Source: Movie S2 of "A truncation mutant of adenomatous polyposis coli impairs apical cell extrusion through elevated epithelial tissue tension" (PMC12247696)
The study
The authors ask whether the protein APC (adenomatous polyposis coli) influences mechanical tension in epithelial cell sheets, using MCF10A human breast epithelial cells edited with CRISPR-Cas9.

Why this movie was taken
Cutting a monolayer with a laser and following the displacement of cell borders is used as a test of tissue tension. Three panels, left to right: (a) WT, unedited cells; (b) APCKO, complete APC knockout; (c) APCTrunc, cells expressing a truncated, N-terminal form of APC. The white signal is an Alexa Fluor 647-conjugated antibody against the outer part of E-cadherin, a cell-cell adhesion protein, added to the live cells to show their borders. A two-photon laser (790 nm) ablated a narrow region, 0.53 µm wide and 79.07 µm high, on a confocal microscope. Frames are 5 s apart; the printed clock (min:sec) runs from 00:00 to 04:05. The exact frame of the cut is not stated. Scale bar 10 µm.

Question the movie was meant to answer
How do the cell borders move after the laser cut, and does this differ among the three cell lines?

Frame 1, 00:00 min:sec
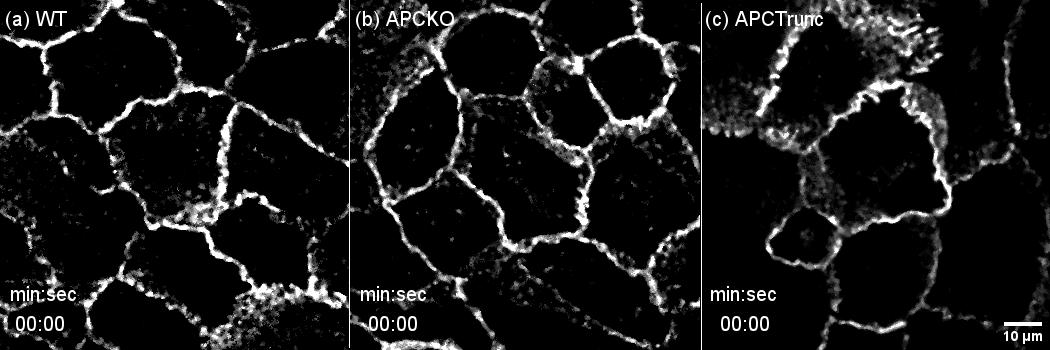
These are sheets of human breast epithelial cells, held together where E-cadherin on one cell grips E-cadherin on its neighbour. Inside each cell, catenins link these contacts to actin, and myosin II pulling on that actin puts the borders under tension, normally balanced across the sheet. APC limits β-catenin in Wnt signalling and also interacts with microtubules and actin, so losing or truncating it could alter this balance. A laser cut breaks the balance locally: the faster and farther the borders recoil, the greater the stored tension, although viscous drag also sets the speed.

All three sheets still look mechanically connected, with no gap or retracting border to show that a cut has been made. WT and APCKO cells meet along mostly continuous E-cadherin borders that join at vertices. In the APCTrunc field, some junctions are jagged, with short finger-like projections, and a broad, fainter band flanks the central cell, probably where neighbouring membranes overlap or the junction slopes through the focal plane. Jagged borders may reflect slack membrane or uneven pulling by actin attached at right angles; one still image cannot distinguish these. The antibody labels only E-cadherin exposed outside the cell, so it shows adhesion sites but not tension itself.

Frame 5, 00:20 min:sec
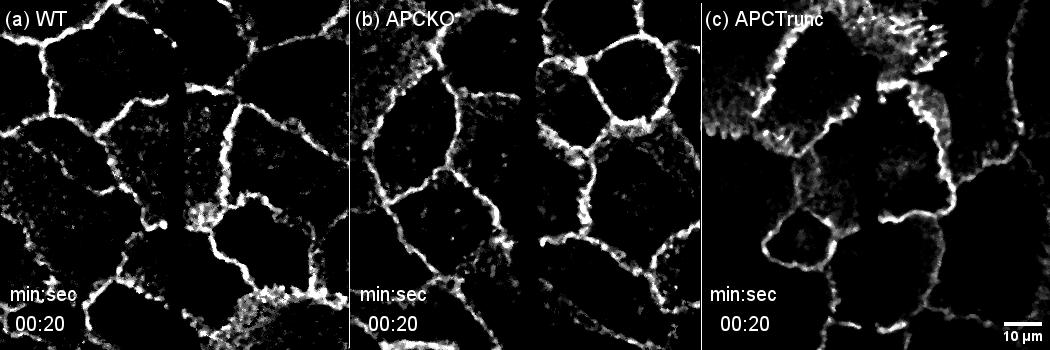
The laser has cut all three sheets, and they have begun to release stored tension. The cut fell between 00:00 and 00:05, when borders crossing the line lose E-cadherin signal and intact vertices on its two sides jump apart: by about 1 µm in WT, 1–2 µm in APCKO and 2 µm in APCTrunc. By 00:20 these separations have grown to roughly 1.7, 2 and 2.7 µm. That is the course expected when actomyosin loses its anchorage: a fast elastic recoil, then slower spreading against cytoplasmic viscosity, attachment to the substrate and the neighbouring junctions.

The unlabelled strip is about 4–6 µm wide in every line, far wider than the 0.53 µm target, and has straight edges even across the cell surfaces. Antibody bleaching or local destruction probably adds to it, so gap width alone overstates recoil. Intact vertices are the safer measure. The APCTrunc cell makes the largest first jump, but the difference is about a micrometre and comes from a single cut per line.

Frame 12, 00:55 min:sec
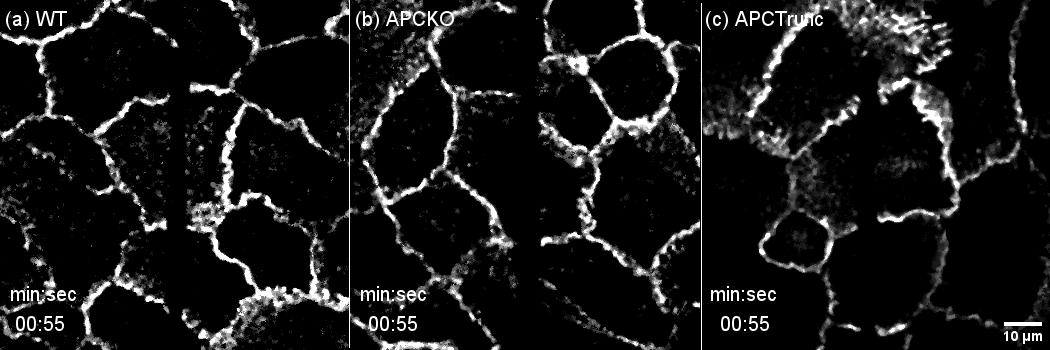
All three sheets are still opening, now by slow creep rather than elastic snap. Between 00:20 and 00:55 the vertices flanking the central cell move apart by a further 1.4 µm in WT (less at its lower border), about 1.6 µm in APCKO and 2.1 µm in APCTrunc, at least as far as the first jump in every line except the lower WT border. Borders one cell farther out shift the same way, so intact junctions are passing the released pull on to neighbours. A viscoelastic sheet would behave like this: cells around the cut keep contracting while their actin networks and substrate attachments yield gradually. Movement in opposite directions on the two sides rules out simple drift of the field.

The severed tips lag behind. In APCTrunc, and at several borders in the other lines, the labelled end beside the strip moves by less than half a micrometre while the vertex behind it retreats 1–2 µm, so the stub is lengthening, probably by straightening. Its tip may be held by the substrate, by damaged material or by membrane that still bridges the cut without label. No severed ends approach each other, and the strip across the WT cell surface stays unlabelled.

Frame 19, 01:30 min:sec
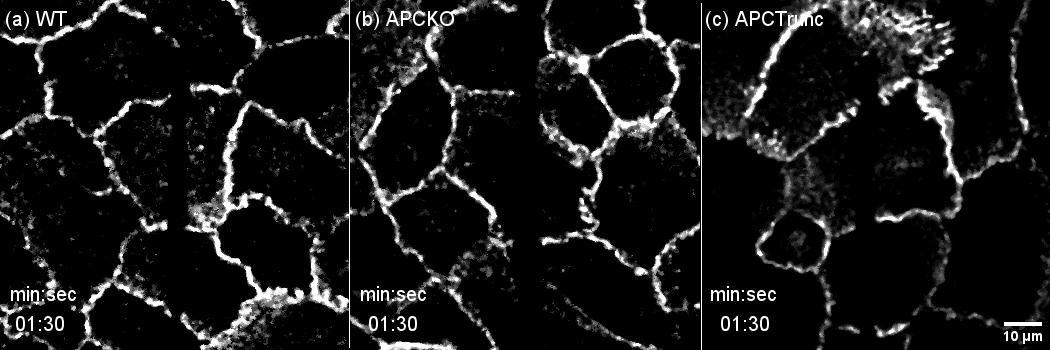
The sheets go on creeping apart, a little more slowly. From 00:55 to 01:30 the separation across the central cell grows by about 0.9 µm at the upper WT vertices, 1 µm in APCKO and 1.7 µm in APCTrunc. In WT most of this is on the right of the cut. In APCTrunc both sides retreat, the left vertex by about 1 µm and the right border by about 0.8 µm, and the small cell below the left vertex is carried along. Neighbours are probably still pulling while the actin networks and substrate attachments yield. Slow creep depends on stiffness and drag as well as tension, so it is a weaker guide to stored tension than the first recoil.

The broad E-cadherin band on the right of the APCTrunc cell has narrowed since the cut, from roughly 6 µm to 4.5 µm at its middle. Overlapping or sloping membrane there is probably being pulled straighter, though a focus change could contribute.

No sheet is sealing the cut. In WT, the strip across the cell surface still lacks E-cadherin label, so exchange from adjoining membrane remains undetectable.

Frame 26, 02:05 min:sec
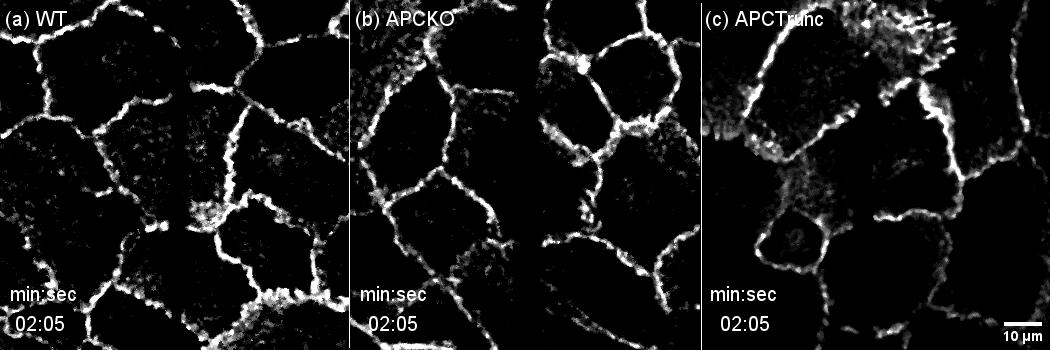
The creep is slowing but has not stopped. Between 01:30 and 02:05 the flanking vertices separate by a further 1.2 µm in APCTrunc, 0.6–0.9 µm in APCKO and about 0.6 µm at the upper border of the WT cell. Only the lower WT vertices have almost settled. Deceleration is expected as stretched junctions and substrate attachments take up the load. APCTrunc remains the fastest, with both its left vertex and its right border still retreating.

Borders that were not cut are being reworked by the stretch. In APCKO, the border on the right of the central cell, a compact band after the cut, has loosened into short oblique E-cadherin strands, as if folds or interlocked edges were being pulled apart. In APCTrunc, the cut stub beside the small cell and the left stub of the lowest severed border have faded to about half of their early signal, while the small cell's own outline stays bright. Unloaded adhesions may be dispersing, or these stubs may be leaving the focal plane.

No line is drawing its wound closed, and the WT surface strip stays unlabelled two minutes after the cut. Actin tethering, membrane damage or antibody cross-linking could each slow E-cadherin's return.

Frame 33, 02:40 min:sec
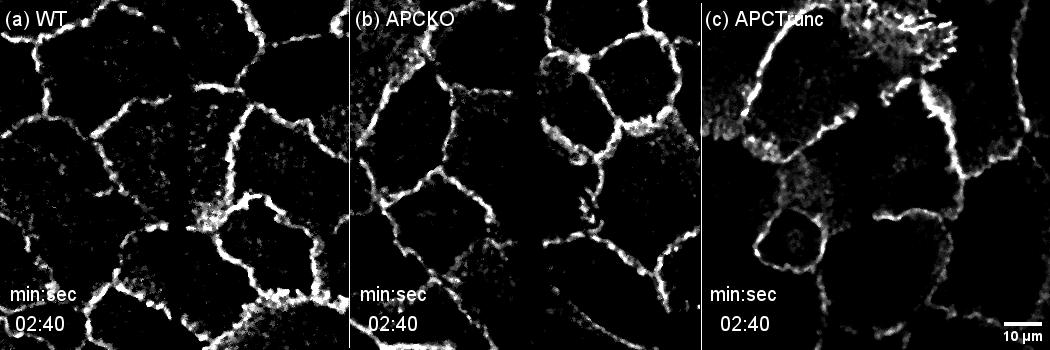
All three sheets still yield outward, with no new fast recoil. Between 02:05 and 02:40 the flanking vertices gain roughly 0.9 µm of separation in APCTrunc, 0.6 µm in APCKO and 0.7 µm at the upper WT border, while the lower WT vertices hold. Each step is under a micrometre, but the movement keeps the same direction on each side of the cut, as expected of slow yielding under a continuing pull rather than random border jitter. It adds little about the initial tension.

E-cadherin is being lost from some cut stubs. In APCTrunc, the stub beside the small cell and the left stub of the lowest severed border drop to about a quarter or less of their early signal, far more than uncut borders nearby. In WT, the left stub of the upper border is becoming patchy, whereas the lower stubs stay bright. Adhesions may disassemble where a border no longer carries load, or the stub may sink out of focus.

Wound closure has not visibly begun: the cut ends do not come together and no E-cadherin border bridges them. Actin or myosin could still be reorganising at the wound edge, but E-cadherin labelling would not show it directly.

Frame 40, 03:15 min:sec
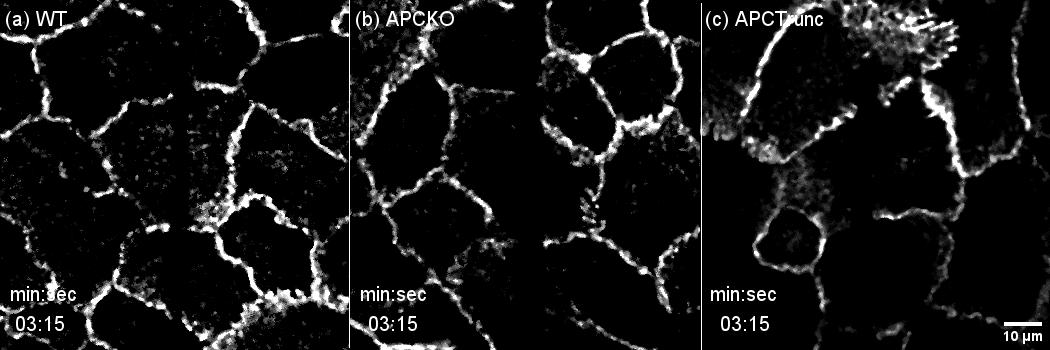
The sheets keep yielding by smaller amounts. Between 02:40 and 03:15 the flanking vertices move apart by about 0.7 µm in APCTrunc and 0.3–0.4 µm in APCKO and at the upper WT border. Both sides of the APCTrunc wound contribute. The remaining pull is therefore close to balanced by neighbouring junctions and the substrate, but not fully.

In APCKO, a gap in E-cadherin has opened between the lower end of the left uncut border and the stub it used to meet, so that vertex may be coming apart or leaving focus. The APCTrunc stub beside the small cell has nearly vanished. General dimming, strongest in APCKO, makes faint borders harder to follow.

In WT, the small cell right of the cut shows short breaks in E-cadherin label near its upper-right corner, which appear and refill within 5–10 s while the cell keeps its shape. The junction is therefore probably not tearing; sparse clusters there may be shifting slightly or passing in and out of focus.

No cut border has rejoined, and the WT surface strip remains depleted of label. More than three minutes after cutting, there is still no visible closure in any line.

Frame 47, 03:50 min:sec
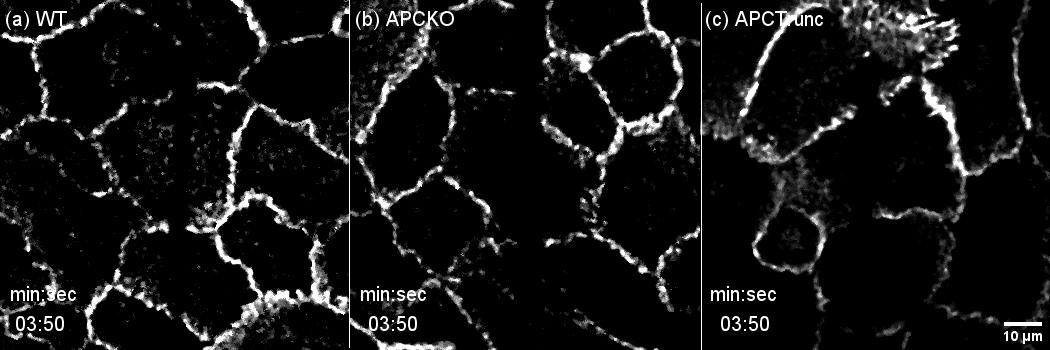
The sheets still creep slowly outward. Over these 35 s the flanking vertices separate by about 0.7 µm in APCTrunc and 0.5–0.6 µm in APCKO and at the upper WT border, while the lower WT vertices do not move measurably. The pull is now small relative to the resistance of neighbouring junctions and the substrate, but it has not disappeared.

In WT, the cut borders behave differently. The two lower stubs facing each other across the cut keep their E-cadherin clusters and length, perhaps because each is still held by both neighbouring cells. The left upper stub is breaking into dots and fading, along with part of the uncut border on the left of the same cell, so a change of focus there is as likely as loss of adhesion. The diffuse E-cadherin patch by the vertex to the right of the cut fluctuates without spreading into the unlabelled strip.

The nearly stationary lower stubs also fit a border that was partly bleached rather than fully severed. E-cadherin label alone cannot separate the two, so this late phase neither proves complete cutting nor ranks tension among the lines.

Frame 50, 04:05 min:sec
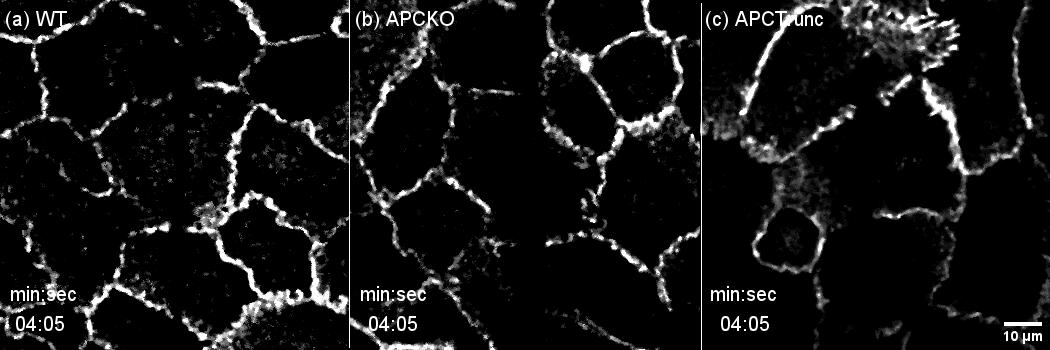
All three sheets end the movie close to, but probably not at, a new force balance. Over these last 15 s the vertices beside the cut shift by only about 0.3 µm or less in any line, near the limit of detection. That is as small as the preceding slow creep would give in so short a time, so it does not show that yielding has ended. No E-cadherin border bridges the gap. Four minutes is probably too short for these cells to rebuild a junction, or the damaged membrane cannot yet support one.

E-cadherin along uncut borders still changes from frame to frame. In WT, the small cell to the right of the cut again loses and regains label near its upper-right corner without changing shape, supporting shifting clusters or focus rather than tearing. Its lower border is serrated, so the jagged junctions noted at the start are not unique to APCTrunc.

The first 5 s are the best guide to tension. APCTrunc showed the largest early recoil and the most creep, but one cut per line cannot establish a difference; that needs initial recoil measured over many cuts, with faster sampling.

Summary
MCF10A cells join through E-cadherin, which catenins link to actin. Myosin II pulls on that actin, so each border is held by opposing pulls from its neighbours. At 00:00 all three sheets are intact. By 00:05 the laser has removed label along a strip in each sheet, and nearby borders have recoiled as local actomyosin lost its anchorage.

This first recoil is the smaller part of the response. All three sheets then creep outward at a falling rate, over about two minutes for most vertices, and are still yielding slightly near the end; only the lower WT vertices settle early. This slow phase fits a viscoelastic sheet sharing load with neighbours and substrate, although cell movement may contribute. Cells beyond those cut shift too, most in APCTrunc, so the disturbance probably spreads through intact junctions. Several cut tips lag behind their vertices, so their stubs lengthen, as if the tips were still held. No wound visibly closes by 04:05. The label cannot show whether every border was fully severed.

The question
The borders move away from the cut in all three lines, quickly and then slowly. By 00:05, vertices flanking the central cell have separated by about 1 µm in WT, 1–2 µm in APCKO and 2 µm in APCTrunc. By 00:55 the values are roughly 2.5–3, 3–4 and 5 µm, and by 04:05 roughly 3–6.5, 6.5–8 and 10 µm, the range depending on the vertices chosen. APCTrunc moves most; APCKO is similar to the upper WT vertices or slightly above them.

The movie answers the question partly. It shows the difference in these cells and is consistent with higher tension in APCTrunc. Most vertices slow down over similar times in all three lines, which in a simple elastic and viscous model favours a larger pull in APCTrunc, but a cell both softer and less anchored would look the same. The cut also crosses cell surfaces, so it releases more than junctional tension: in frog embryos, anillin raised a tension marker at junctions yet slowed junction recoil, explained by its effect on the actomyosin across the cell surface [PMC6424563]. One cut per line, with 5 s sampling, cannot establish a difference between genotypes.

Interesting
First, the broad E-cadherin band on the right of the central APCTrunc cell narrows from about 6 to 3 µm at its middle by 04:05. Overlapping membrane may be pulled straight, giving slack that permits extra displacement. Confidence is moderate, since focus could change; z-stacks with a membrane marker would test it.

Second, some severed stubs fade far more than nearby uncut borders. In APCTrunc, the stub beside the small cell and one at the lowest cut border lose about 90% of their signal by 03:15, and the upper left stub in WT breaks up later. Other stubs persist in each line, so this is not specific to APCTrunc. Adhesions that lose their load may disassemble or be internalised, but focus is possible. Confidence is low; tagged E-cadherin with an α-catenin marker, plus bleach-only controls, would help.

Third, in APCKO, the uncut border on the right of the central cell loosens from a compact band into short oblique E-cadherin strands by 02:05. Folded or interlocked membrane may be unzipping as the neighbour pulls away. I am fairly sure of the strands, unsure of their cause; z-stacks with labelled membrane and actin could distinguish stretch from tilt.

